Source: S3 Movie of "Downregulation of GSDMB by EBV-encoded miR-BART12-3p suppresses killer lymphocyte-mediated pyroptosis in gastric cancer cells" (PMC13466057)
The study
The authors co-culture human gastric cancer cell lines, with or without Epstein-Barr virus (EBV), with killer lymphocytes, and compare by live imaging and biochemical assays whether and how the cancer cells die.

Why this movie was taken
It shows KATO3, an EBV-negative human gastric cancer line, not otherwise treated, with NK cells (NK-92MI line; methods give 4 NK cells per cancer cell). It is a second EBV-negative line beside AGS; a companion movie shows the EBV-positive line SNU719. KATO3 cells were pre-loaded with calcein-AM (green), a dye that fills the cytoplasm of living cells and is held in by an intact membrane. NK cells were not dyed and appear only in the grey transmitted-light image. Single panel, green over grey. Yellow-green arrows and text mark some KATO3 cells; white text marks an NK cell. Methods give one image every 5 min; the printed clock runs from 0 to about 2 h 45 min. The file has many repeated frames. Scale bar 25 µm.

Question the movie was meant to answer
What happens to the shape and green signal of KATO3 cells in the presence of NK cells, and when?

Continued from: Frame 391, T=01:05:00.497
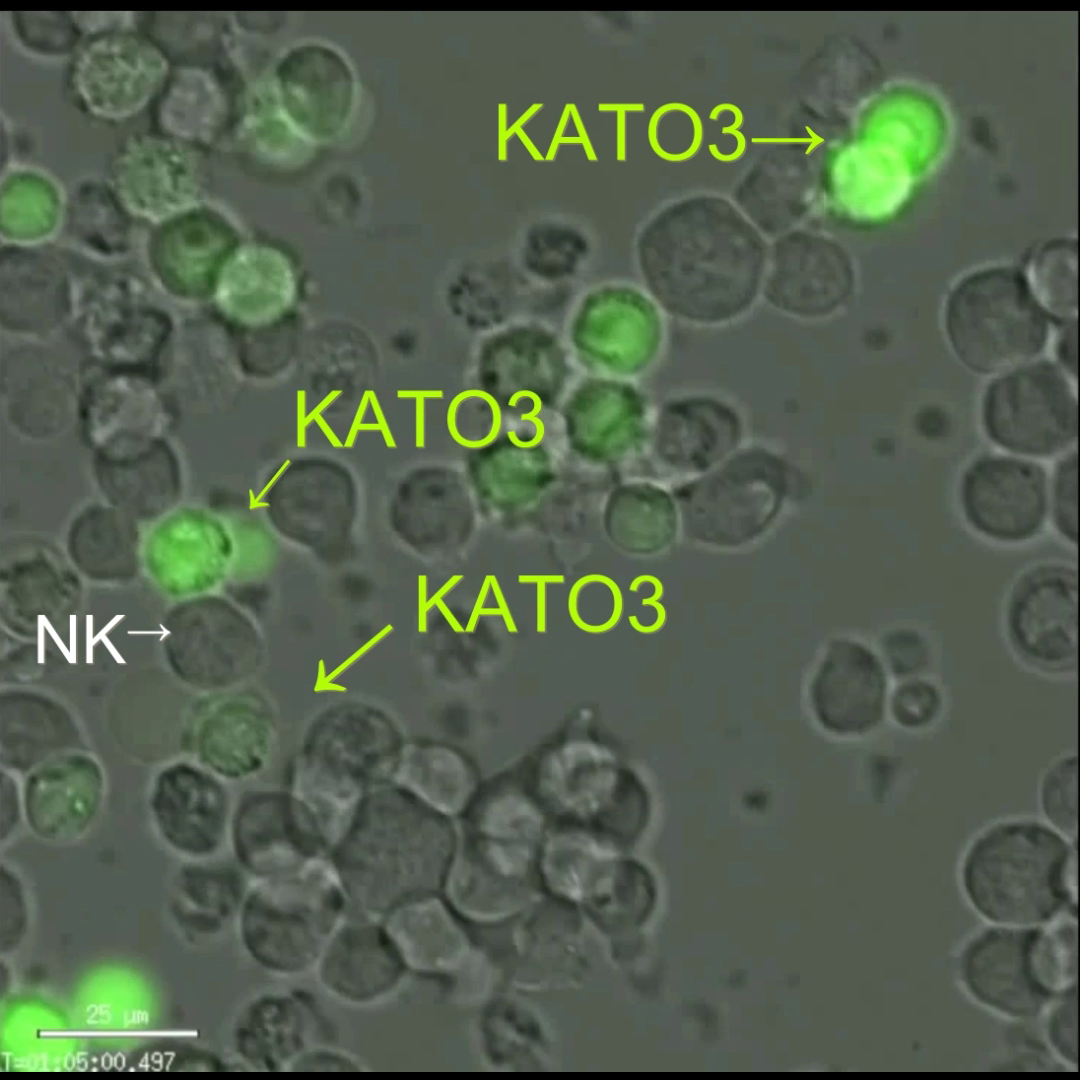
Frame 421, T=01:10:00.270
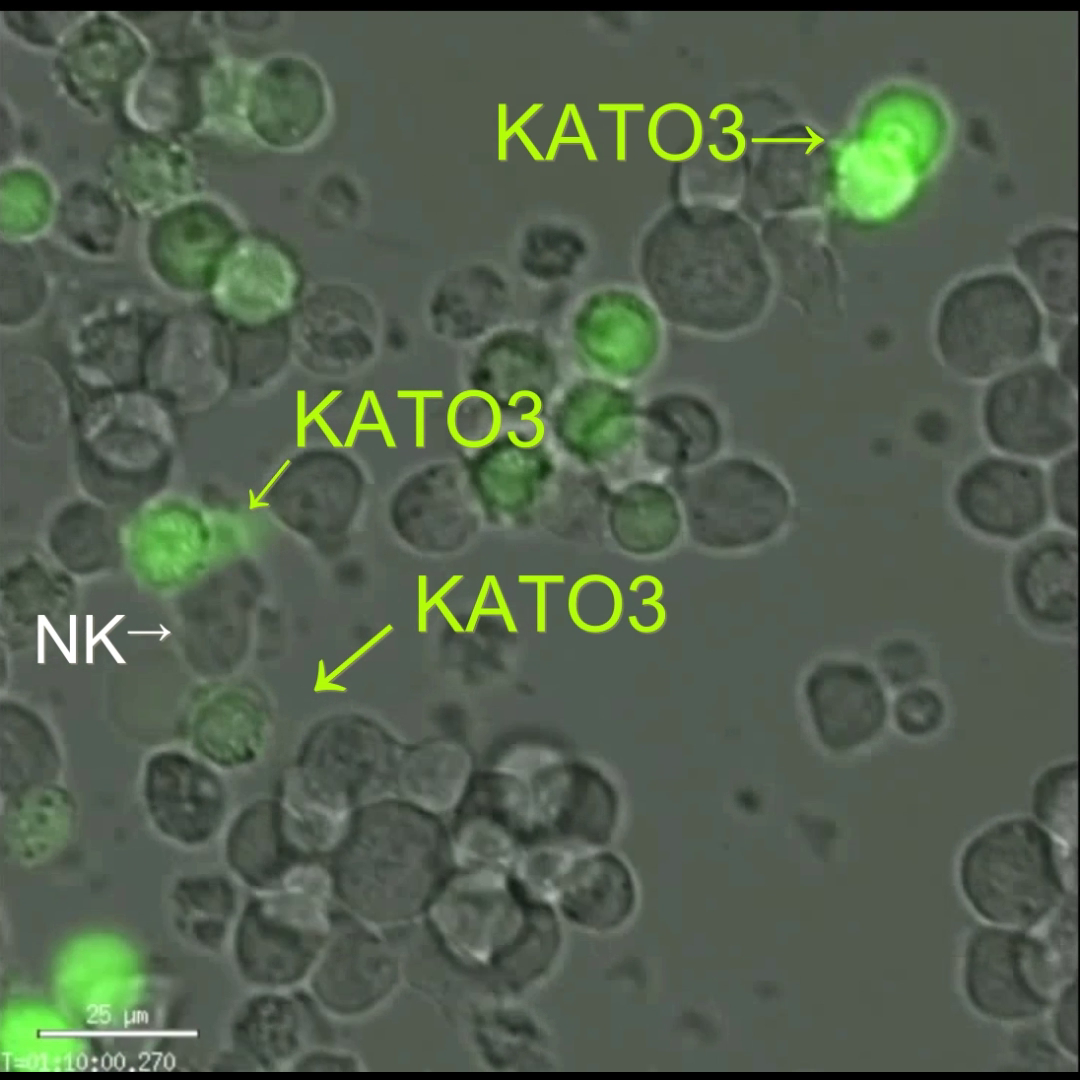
The balloon beside the lower left KATO3 cell is swelling: it is now about 14 µm across, against 12 µm five minutes ago, while its calcein looks slightly fainter. Growth with dilution is what water entering a sealed, swelling bleb would produce, though the image does not show the neck.

The upper arrowed KATO3 cell has not followed with rupture. Its pale balloon has become a tapered, ragged projection again while the body stays bright. This weakens my idea of progressive swelling: the lobe may be a reversible bleb, or cytoplasm drawn out as the body shifted about 3 µm away from it. Leakage confined to a sealed-off lobe is also possible.

The labelled NK cell has changed from smooth and round to elongated and uneven, now spanning between the upper KATO3 cell and the lower remnant. This suggests renewed actin-driven movement, though NK injury or a focus change is possible.

The speckled KATO3 cell near the left edge has moved about 6 µm without further dye loss, so its pale, grainy look does not establish leakage. The joined pair keeps its dye, and the lower remnant is little changed.

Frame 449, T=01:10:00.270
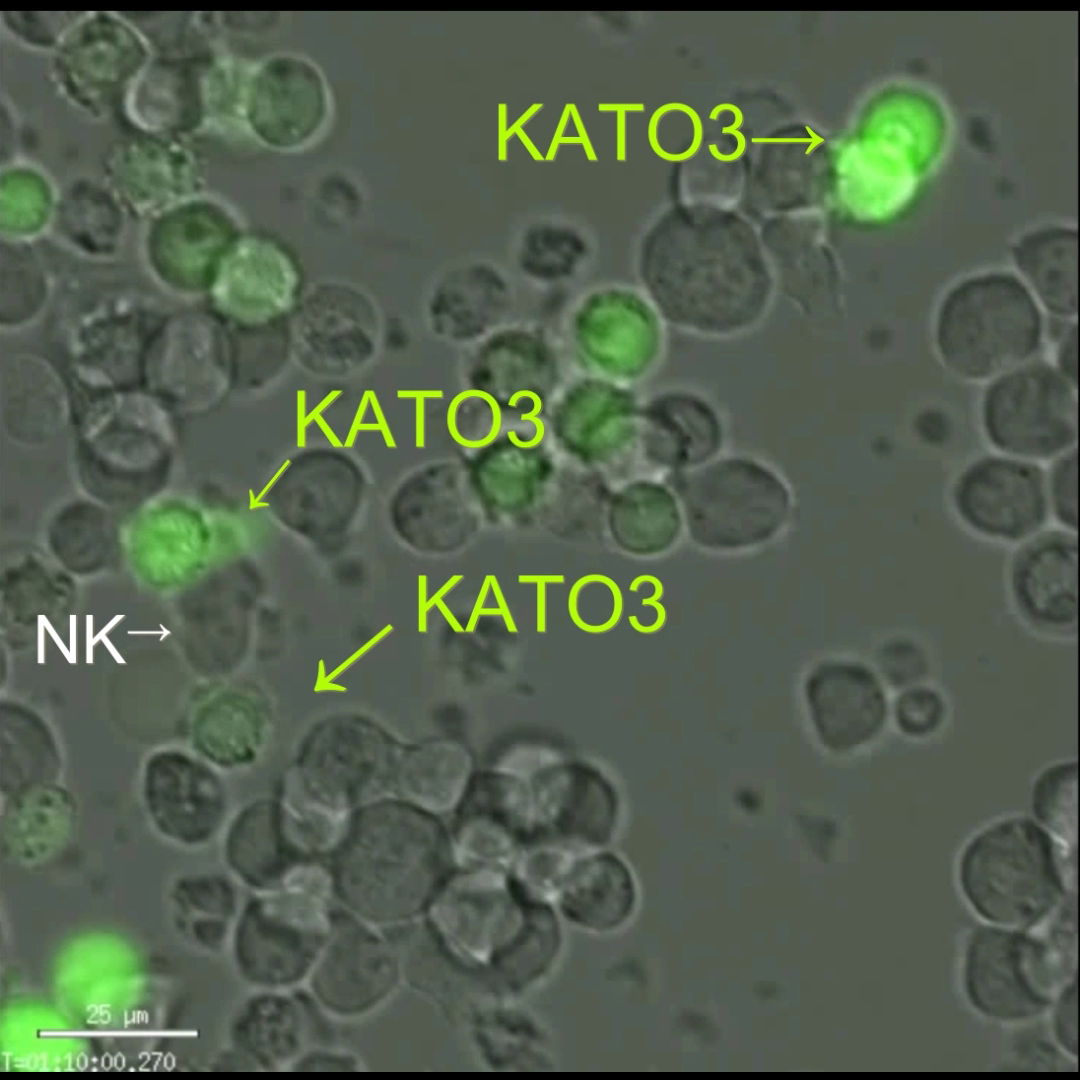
The KATO3 and NK cells have had no further time to act: the clock still reads 1 h 10 min and the same image is being held. The unchanged calcein in the upper arrowed cell, the joined pair and the lower left balloon therefore says nothing new about whether membranes are holding, leaking or resealing.

The held view shows what became of the lower arrowed KATO3 cell's lobe. A very faint, smooth disc about 14 µm across abuts the grainy body exactly where the lobe dimmed between 20 and 30 min, and has stayed there since. It is therefore most likely that lobe: a swollen membrane balloon almost emptied of calcein, as lytic ballooning predicts, rather than an out-of-focus neighbour. Its intact outline suggests that dye left through pores too small to collapse the membrane, or that the leak was elsewhere in the body.

In the upper cell, a dark notch partly separates the bright body from its ragged projection, so a narrow neck remains possible. The next time point can test whether the projection loses dye without the body.

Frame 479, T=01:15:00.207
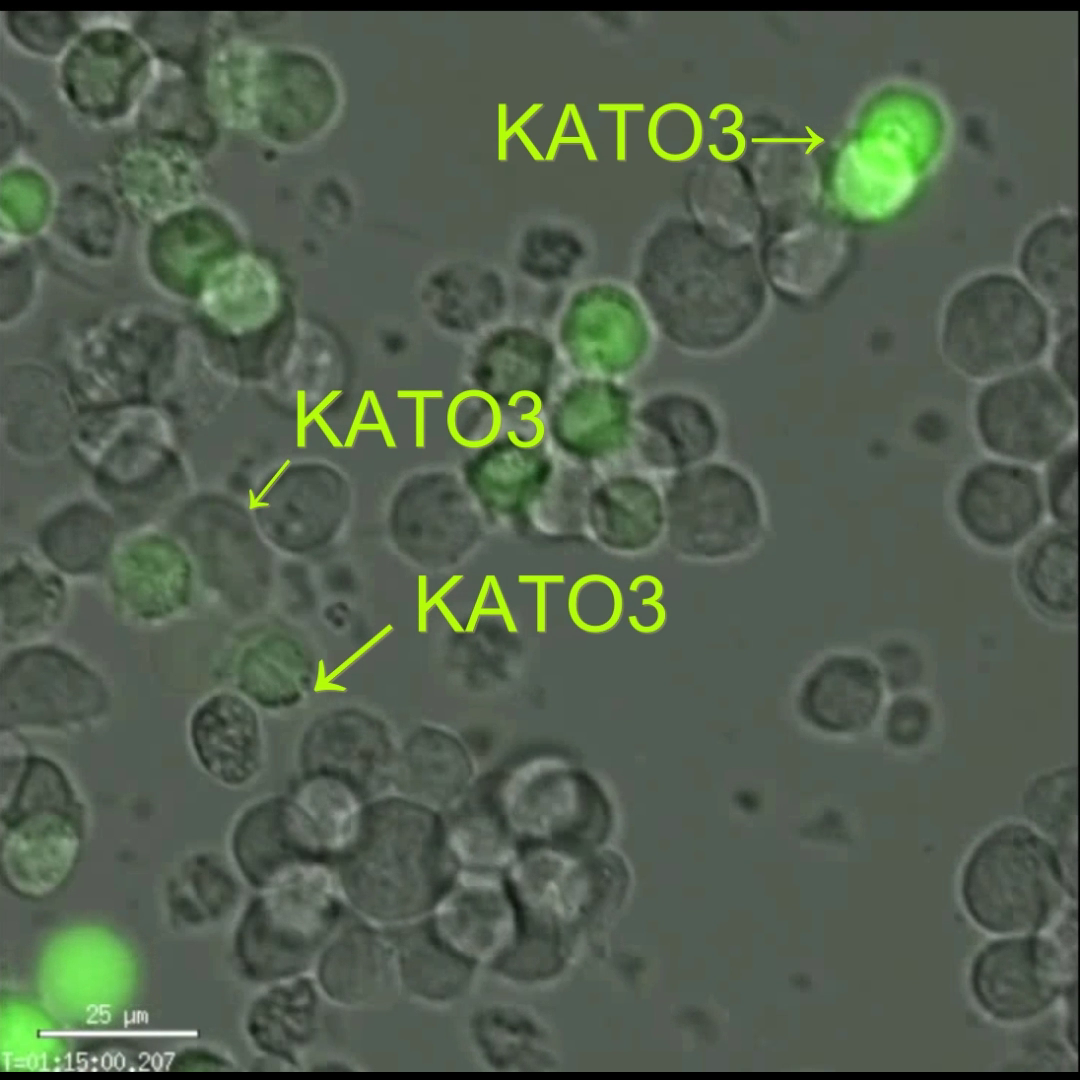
The upper arrowed KATO3 cell is now losing its membrane barrier, 65 min after its projection first appeared. Within five minutes its body has lost more than half its calcein signal and the projection has gone dim, while the joined pair and other KATO3 cells barely change, which argues against bleaching. Body and projection failed in the same interval, so a leak confined to a sealed-off lobe is unlikely. The body remains about 13 µm across, grainy and unshrunken, like the lower cell when it leaked: long shape change, then fast permeabilisation.

A pale oval now lies where the projection was. It carries slightly more calcein than the medium, which favours the emptied, swollen lobe, but it is also darker and more textured than the lower cell's clear balloon. It could still be the labelled NK cell, which has left its earlier place.

The lower remnant has shifted about 11 µm together with its faint balloon and its granular undyed neighbour, suggesting that they adhere or drift together. That the disc travels with the remnant supports its being part of that cell.

The calcein balloon in the lower left corner has reached about 15 µm and dimmed a little more, still with no sign of rupture.

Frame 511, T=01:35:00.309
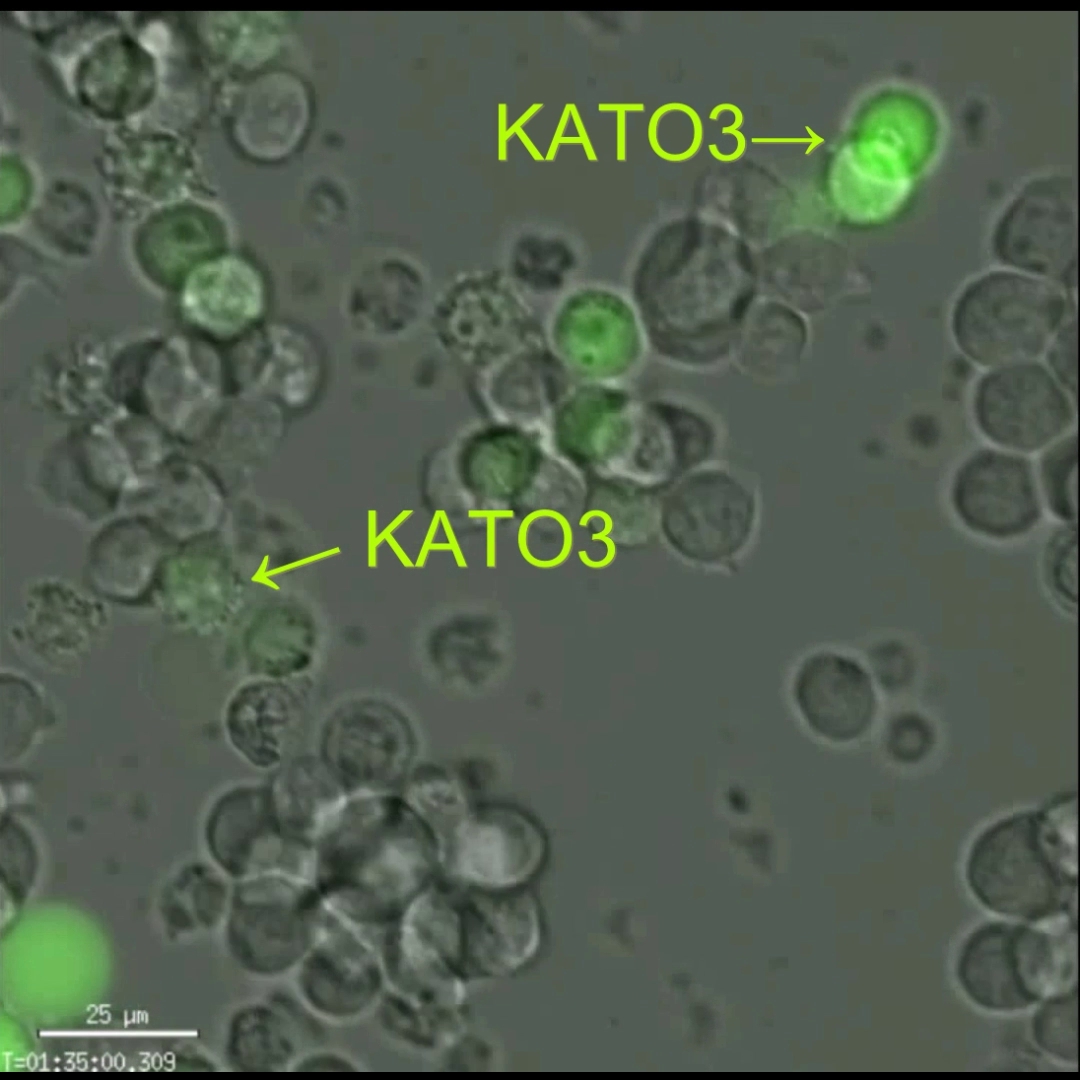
KATO3 cells keep failing by swelling and lysis in NK-rich surroundings. In the lower left corner, the calcein balloon beside a KATO3 cell has expanded from about 15 to 19 µm while dimming steadily, with an even interior and a round outline. Its rim has not blurred nearly as much as its radius has grown, so this is real swelling with dilution rather than a cell drifting out of focus. Water is probably entering faster than the membrane can be retracted.

In the central cluster, a cell that was already dim turned grey and grainy by 1 h 25 min and is now a ragged, speckled remnant, which probably marks another leak, although neighbours overlap it.

The upper arrowed KATO3 cell changed mainly between 1 h 20 and 1 h 25 min: its grainy body became speckled and ragged, moved about 8 µm to the lower remnant, and has since stayed nearly as wide. The pale oval beside it disappeared in the same step. This fits lytic failure followed by surface breakdown better than apoptotic condensation, without identifying the pore-forming route.

The joined pair has extended a dim, calcein-containing lobe from its smaller body toward undyed cells, probably NK, faint from about 1 h 20 min and clearer by 1 h 35 min. Both bodies remain bright, so this is probably a new bleb.

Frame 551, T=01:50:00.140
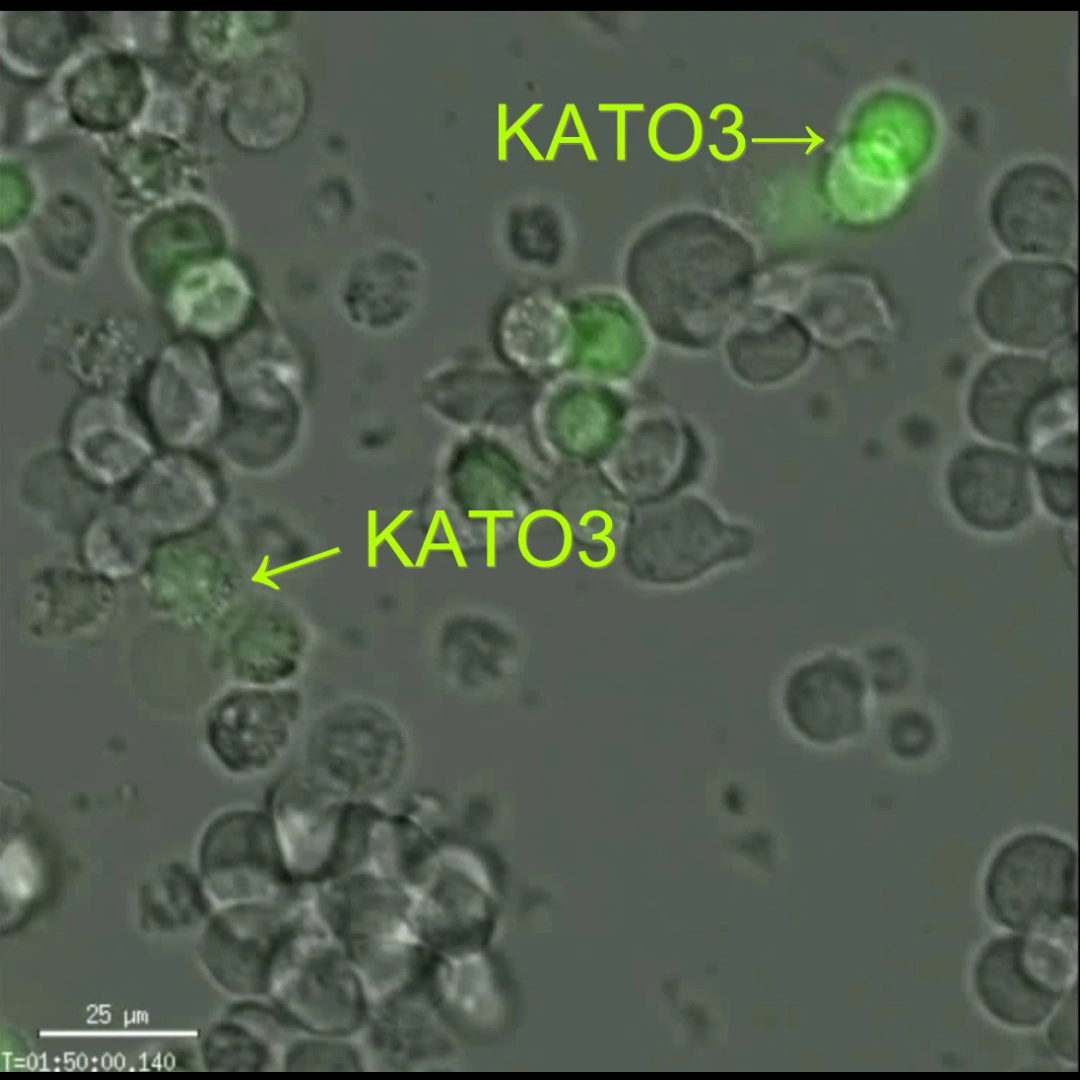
The giant balloon in the lower left corner bursts. It is still a smooth, calcein-filled sphere nearly 19 µm across at 1 h 40 min and is gone by 1 h 45 min, and the adjoining KATO3 cell, partly out of view, loses most of its remaining signal in the same step. Having swollen and diluted for 45 min first, it most likely ruptured as one compartment with that cell, the final stage of lytic ballooning. Both moving out of view together is less likely. The pale, grainy KATO3 cell left nearby had been beside the balloon for some time, so it is not the remnant.

The arrowed joined KATO3 pair still resists lysis. Both bodies keep bright calcein and the dim lobe, now about 30 min old, has brightened and lengthened, although the undyed cells beside it have shifted and stretched away. A leak should disperse, so this is probably a sealed bleb, and it does not need constant close contact.

The arrowed dead remnants remain grainy and unshrunken, with the lower one's emptied balloon still attached. In the central cluster, the ragged remnant is replaced by a rounder, granular undyed body against a still-bright KATO3 cell; these images do not show whether it compacted or another cell arrived.

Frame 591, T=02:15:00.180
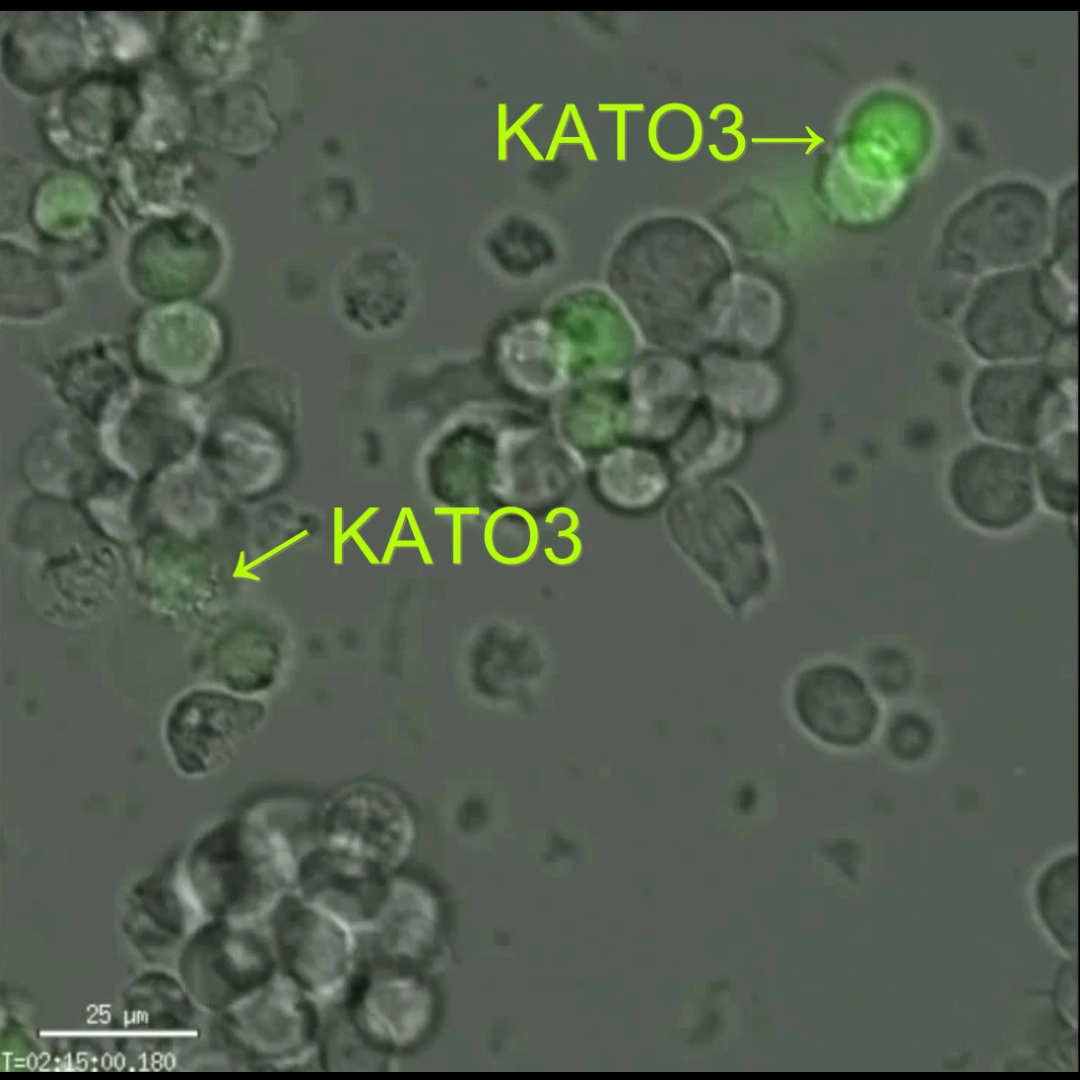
NK cells, to judge from the undyed cells' behaviour, keep gathering around surviving KATO3 cells without clearly breaching another in these 25 minutes. In the central cluster, the undyed neighbours of three KATO3 cells shift from a loose, partly elongated group to a tight, rounded one, drawing in most between 2 h 10 and 2 h 15 min. All three KATO3 cells keep calcein, although one is dimmer where neighbours overlap it. Adhesion therefore does not guarantee prompt lysis: NK cells may be exhausted or not triggered, or these targets may resist.

The joined pair keeps its dye, though both bodies are fading slowly. Its lobe has now lasted about 55 min and reaches farther out while remaining dim, which fits a slowly swelling, sealed bleb, even as an undyed cell reaches its tip.

Toward the left, the pale KATO3 cell that had settled on its smooth neighbour slides about 8 µm off it and becomes smooth and round while retaining calcein, so its earlier paleness probably came from its height. The ragged KATO3 remnant on that neighbour's other side persists unchanged.

The dead remnants stay dim and grainy without fragmenting. Their granular undyed neighbour became wedge-shaped by 2 h 15 min, possibly deforming after death or still moving.

